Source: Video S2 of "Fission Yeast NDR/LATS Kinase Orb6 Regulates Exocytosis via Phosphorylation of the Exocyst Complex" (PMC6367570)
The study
The authors ask how Orb6 controls cell polarity and growth in Schizosaccharomyces pombe. Their main tool is orb6-as2, an allele mutated in the ATP-binding pocket so that the kinase can be inhibited with the nucleotide analog 3-BrB-PP1. They film living cells before and after adding the analog.

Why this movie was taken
It is a control. The cells are wild-type for Orb6 (orb6+), without the analog-sensitive mutation, and receive 3-BrB-PP1 (30 µM in the methods). They express CRIB-3mCitrine, a reporter of active Cdc42 (Cdc42-GTP). Single panel, shown in inverted greyscale, so darker means more signal. Each frame is a maximum projection of 11 confocal planes 0.7 µm apart, at 25°C. Frames are 4 min apart, for about 240 min. The caption says the analog was added after the first frame; the label '+ 3-BrB-PP1' marks its presence. No clock or scale bar is visible.

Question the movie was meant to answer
What do growth, division and the distribution of active Cdc42 look like over time in orb6+ cells given 3-BrB-PP1?

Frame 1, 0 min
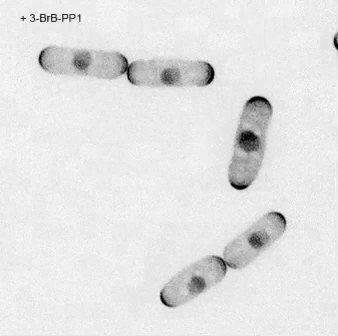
Fission yeast are rods that grow only at their tips. At each tip the GTPase Cdc42, loaded with GTP by its exchange factors Gef1 and Scd1, directs actin cable assembly and exocytosis, so new membrane and wall go in there. CRIB-3mCitrine binds Cdc42-GTP and so reports where that activity sits. From other work, Orb6 helps confine it: Orb6 phosphorylates Gef1, which favours 14-3-3 (Rad24) binding and keeps Gef1 off the cortex (PMC8228308). Here Orb6 lacks the analog-sensitive pocket, so 3-BrB-PP1 should not inhibit it, and any change would point to off-target drug effects or to imaging stress.

The cells start out normally polarized and in interphase, each with one roughly central nucleus and no CRIB band at mid-cell. CRIB forms caps at the tips, while the sides are nearly bare. The solitary cell and the upper pair have active Cdc42 at both ends, though often unequally. The lower pair, about four-fifths as long as the solitary cell, are probably sisters still touching after an earlier division. One already has caps at both ends, as expected of bipolar growth; the other has a strong cap at its outer, old end and an almost bare new end, so it is probably still monopolar. The nuclear signal is a known pool of this reporter, not evidence of Cdc42 activity there. By the caption, this frame precedes the analog, despite the label.

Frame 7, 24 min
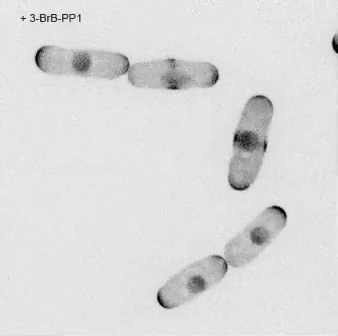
Two of the longest cells, the solitary one and one of the upper pair, move Cdc42 activity from their tips to mid-cell, as expected on entering mitosis. CRIB shows a first faint mid-cell patch in the paired cell at 20 min. By 24 min it sits at the cortex on both sides of the nucleus in both cells, probably the edges of a band around the division site. Tip caps weaken, and one end of the paired cell is nearly bare. In other work, Gef1 activates Cdc42 there as the cytokinetic ring assembles. The solitary cell's nucleus is still single and round; the other's is blurred and slightly elongated, perhaps early nuclear division. Stress-induced side patches are an alternative, but the matching position over the nucleus argues against them; nuclear division would settle it.

The shorter lower pair stay in interphase with bare sides and extend mainly at their outer, old ends, so polarized growth continues with the analog present.

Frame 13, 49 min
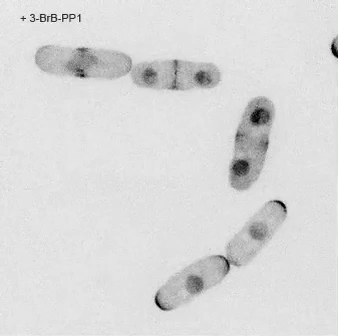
Nuclear division settles the earlier question: the mid-cell Cdc42 activity marks division sites, not stress patches. In the solitary cell the nucleus is two-lobed by 28 min. Its daughters are well apart by 37 min and farthest apart near 41 min, a speed that fits anaphase spindle elongation. The paired cell divides its nucleus at about the same time. In both, the daughter nuclei then drift back toward the middle, probably after spindle disassembly.

Both cells lose their tip caps and barely lengthen, as expected when growth machinery is redirected to cytokinesis. CRIB at the solitary cell's division site peaks around 28–33 min, then weakens. In the paired cell it narrows by 49 min to a thin line across the cell, probably membrane at the ring or forming septum; a projection cannot show whether it is closed.

The other upper cell follows, losing its caps by 45 min and gaining a mid-cell band over a broadened nucleus. The lower pair keep their caps and extend slowly, with bare sides, so the analog blocks neither growth nor mitotic entry.

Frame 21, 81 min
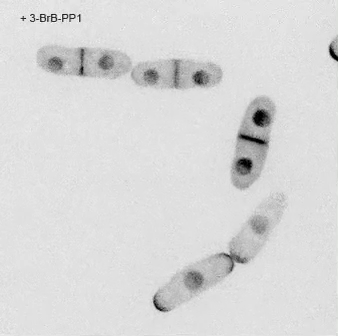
Three cells pass through cytokinesis, with active Cdc42 now on the membrane partitioning each one. In the solitary cell, CRIB marks mainly the cortical edges at 53 min, spans the cell by 61 min and is a dense line from 69 min. In other work Gef1 reaches the ring first and Scd1 joins later on the ingressing furrow, where it promotes septum formation (PMC8228308), so this second rise probably follows furrow ingrowth and septum deposition.

The paired cell is ahead. Its line is dense across the cell at 61–69 min, then leaves the edges and shortens to about half the cell width by 77 min, as expected if active Cdc42 follows the closing membrane edge and is switched off behind it. By 81 min only a faint full-width line remains, probably the two new membranes after closure, though the sisters have not visibly separated. Its neighbour completes nuclear division by about 61 min and forms its line at 77–81 min, repeating the sequence.

The lower pair remain in interphase. The in-focus one lengthens slightly with both caps present. Its sister's old-end cap thins from about 61 min and by 81 min that tip is blurred, probably tilting out of the imaged planes, so the loss need not be biological. CRIB appearing at her new end by 77–81 min is firmer and fits early bipolar growth.

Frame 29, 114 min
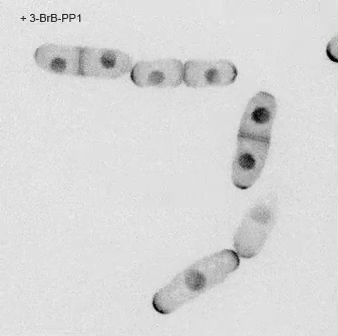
The dividing cells are leaving cytokinesis and returning Cdc42 activity to their old ends. In the paired cell, CRIB reappears at the outer tips by 94 min, before its sisters part. They pull apart between about 106 and 114 min, probably as glucanases digest the septum and turgor rounds the new ends, which soon carry little CRIB. In other work, cells mutant for Pmo25, an upstream member of the Orb6 network, are slow to separate (PMC12803953), so timely parting fits an intact Orb6 pathway.

The solitary cell's division line shortens toward the centre between about 85 and 94 min, the pattern expected of a closing ring, then becomes a faint, nearly double line, probably the two membranes flanking the septum. Its old ends regain CRIB by 110 min, one more strongly. The last divider follows: its line concentrates centrally by 102 min and is faint by 110 min.

The in-focus lower cell keeps fluctuating CRIB at both ends and lengthens by nearly a tenth, with its new end advancing more than its old end, so growth is bipolar. Its sister keeps CRIB at her new end but looks shorter and blurred, probably tilting further out of the imaged planes.

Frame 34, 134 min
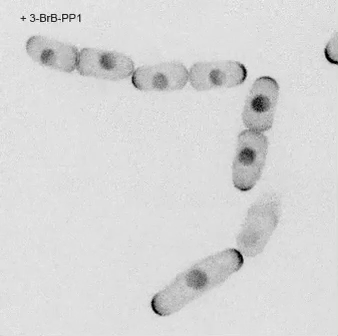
The remaining two dividing cells complete separation, so all three in-focus divisions yield parted sisters with the analog present. The solitary cell's division line resolves into two membranes by 118 min, then notches at its edges at about 122–126 min. The new ends round out by 130 min, an abrupt change that fits turgor bulging the new walls once the septum is digested. The last divider parts at 130–134 min. Each separates roughly 45–60 min after its dense CRIB line formed.

The daughters rebuild polarity mainly at old ends. The paired cell's daughters strengthen their outer caps, while their new ends stay nearly bare, the expected monopolar state. One solitary-cell daughter builds its cap unevenly, perhaps reflecting known Cdc42 oscillations.

The in-focus lower cell keeps two strong caps, bare sides and one nucleus. Its tilted sister probably enters mitosis. She loses CRIB at the shared end by 122 min, her nuclear signal broadens and fades at 122–126 min while CRIB patches appear at the cortex beside it, and by 134 min a nucleus sits much closer to the shared end. Cap loss, cortical patches and fast nuclear displacement together match anaphase in the other cells, with the second nucleus presumably outside the imaged planes; tilting alone explains this sequence poorly.

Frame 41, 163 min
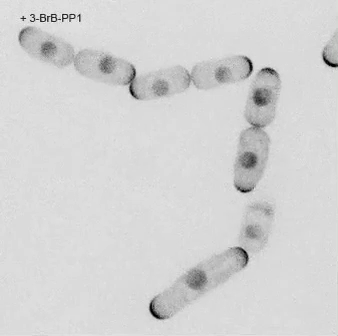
All six in-focus daughters are now in monopolar growth: Cdc42 activity concentrates at their old ends, where they extend by roughly a tenth, while their new ends stay nearly bare. The last divider's daughters catch up, their faint outer signal becoming clear caps by 155 min. The abutting old ends of two neighbouring daughters push and slip past each other, bending the chain, as expected when growth is confined to tips. None shows new-end takeoff, which in other work requires sufficient length and G2. Their bare sides argue against Gef1 spreading through Orb6 inhibition.

The in-focus lower cell still extends at both ends, with both caps active. It is now about 15% longer than the solitary cell was on entering mitosis, yet its nucleus is single and no mid-cell band has formed, so it is dividing late for its size.

Its tilted sister gains a CRIB arc across her far side from about 142 min, strongest near 146–159 min and weakening by 163–167 min. It lies beyond the relocated nucleus, which drifts slightly back from the shared end, as daughter nuclei did after anaphase in the other cells. The arc is probably her division site seen obliquely, with the other daughter outside the imaged planes; a tilted tip cap is less likely because the nucleus moved first.

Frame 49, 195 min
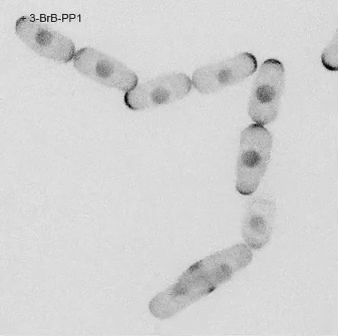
The in-focus lower cell has entered mitosis and redirected Cdc42 activity from growth to division. Both caps persist to 183 min. A CRIB patch appears on one side of mid-cell at 187 min as the caps fade; by 191 min patches flank a broadened nucleus, and by 195 min two daughter nuclei lie on either side of the marked division site. Elongation stops as the caps go. This repeats the sequence of the earlier dividers, so neither mitotic entry nor division-site activation is blocked after about three hours with the analog.

Some daughters begin activating Cdc42 at their new ends from about 175 min. The outer daughter of the leftmost pair swings first: her new-end CRIB rises through 183 min as her old-end cap falls to about half. The solitary cell's upper daughter shows a new-end arc at 175 min that then weakens, and her lower sister forms a distinct new-end cap at 195 min as her old-end cap dips. These opposed changes fit known competition between tips and need not yet be stable new-end takeoff. The middle pair stays largely monopolar, and all six keep bare sides.

The tilted cell's CRIB arc fades, and faint CRIB returns at the shared end from about 191 min, while one nucleus is visible. This resembles the earlier dividers leaving cytokinesis and supports, without proving, a division with one daughter out of view.

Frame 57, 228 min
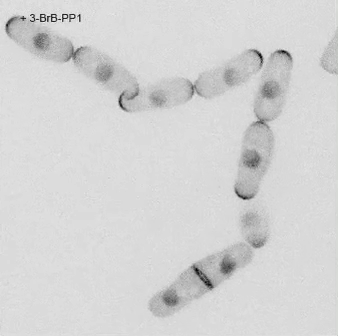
The long lower cell completes anaphase and builds a Cdc42-marked ring across its middle. Its daughter nuclei are well apart by 207 min while CRIB at the division site is weak. Active Cdc42 then outlines the site as a thin curved line at 216 min and as a narrow loop with a paler interior at 220–224 min, probably a still-open ring seen slightly obliquely. By 228 min the loop is filling in, so the late cytokinetic rise recurs more than three hours into treatment. Both tips stay bare. A neighbour at the field edge loses its strong cap gradually from about 207 to 228 min, perhaps also entering mitosis, though its middle is out of view.

The solitary cell's lower daughter loses most of her new-end cap by 207 min, then regains a smaller one from about 224 min beside a strong old-end cap. Her sister's new end brightens near 216 min, then fades. The leftmost pair's outer daughter likewise loses new-end CRIB at 207 min and rebuilds it by about 224 min. These swings favour competing tips over abrupt, stable takeoff. Her inner sister and one middle daughter hold new-end CRIB more persistently, probably early bipolarity.

Daughters keep extending with bare sides, and two abutting old ends now curl around each other. The visible tilted cell strengthens a cap at the shared end. If she is a daughter of a division out of view, this is her old end and she is resuming monopolar growth.

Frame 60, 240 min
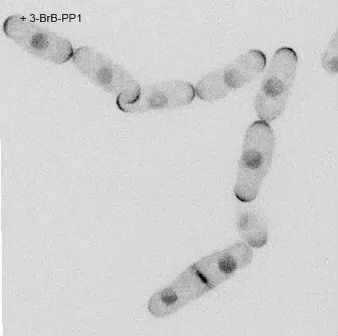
The long lower cell is probably finishing ring constriction. Active Cdc42 reached both cell edges at 228 min, then withdraws from them and concentrates into a short, dense bar at the centre by 240 min. This fits Cdc42 following the closing membrane edge and shutting off behind it on the walled-off membrane, as in the earlier dividers. Both tips remain almost bare.

The field-edge neighbour, capless since 228 min, now shows a nucleus close to its visible tip, supporting anaphase.

The solitary cell's lower daughter strengthens her new-end cap while keeping her old one, now favouring bipolar growth over a swing, though 12 min is brief. Her sister stays mainly monopolar. The leftmost outer daughter also carries similar CRIB at both ends. The curled old ends keep strong CRIB, and sides stay bare. The visible tilted cell keeps its cap at the shared end; its presumed sister never enters the imaged planes.

After four hours, orb6+ cells still grow at tips, divide and confine active Cdc42, with no clear off-target effect of the analog.

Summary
Fission yeast have one polarity system that serves growth and division in turn. In interphase, Cdc42-GTP at the tips directs secretion and wall growth; in mitosis it leaves the tips for the division site. At 0 min all in-focus cells carry tip caps, with bare sides. Three cells then divide: Cdc42 activity reaches mid-cell at 20–45 min, nuclei divide by about 61 min, and dense CRIB lines mark the partitions by 81 min. Each line then leaves the cell edges and concentrates centrally, probably with ring closure. Sisters part at 106–134 min, roughly 45–60 min after the dense lines formed. The six daughters regain CRIB mainly at old ends and grow there; from about 175 min some also activate Cdc42 at new ends, at times transiently. Of the lower pair, the tilted cell probably divides from about 120 min, with one daughter out of view. The in-focus one grows at both tips until 183 min, enters mitosis at 187–191 min, and by 240 min concentrates Cdc42 activity in a central bar. From other work, Orb6 keeps Gef1 off the cortex, which fits the bare sides throughout.

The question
With the analog present, orb6+ cells grow at their tips, divide, separate and regrow from old ends. Active Cdc42 stays at tips in interphase and moves to mid-cell for division, with no lasting patches on the sides. The 0, 49, 134, 195 and 240 min frames show this cycle. The movie answers the question clearly in qualitative terms. This movie alone cannot show that the drug acted, but in a companion movie orb6-as2 cells with the analog hardly elongate while wild-type cells beside them do. Limits remain: few cells, one pre-drug frame and no untreated orb6+ cells here. Subtle effects on growth rate or cell-cycle timing cannot be excluded, and the tilted cell's division is inferred from one visible daughter.

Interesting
1. The late-dividing lower cell enters mitosis about 20% longer than the first three, and about an hour after its presumed sister's probable mitosis. Wild-type division length is usually tightly controlled, so this could mean a mild drug- or light-induced delay, natural variation, or foreshortening of the others. The sister's earlier division argues against a uniform delay. Confidence is low, from one cell. Test: measure division lengths in many cells with drug, solvent or neither, at varied light doses.

2. New-end activation is not a single switch. The leftmost outer daughter's new end gains CRIB at 175–183 min as her old end weakens, loses it at 207 min, then by 240 min both ends are active. In two of the three sister pairs the sister with more new-end CRIB changes over time. Tips may compete for limited Cdc42 activators until the cell can supply both. Confidence is moderate; touching ends blur the signal. Test: faster imaging of well-separated daughters, with birth-scar staining and measured growth at each end.

3. CRIB leaves the septum edges and concentrates centrally in all four in-focus divisions (for example 69–77 and 228–240 min). Cdc42 may be inactivated behind the closing membrane. Confidence is moderate to high for the pattern, moderate for the cause. Test: image end-on with ring and septum markers, and repeat in mutants lacking Cdc42 GAPs such as Rga4.

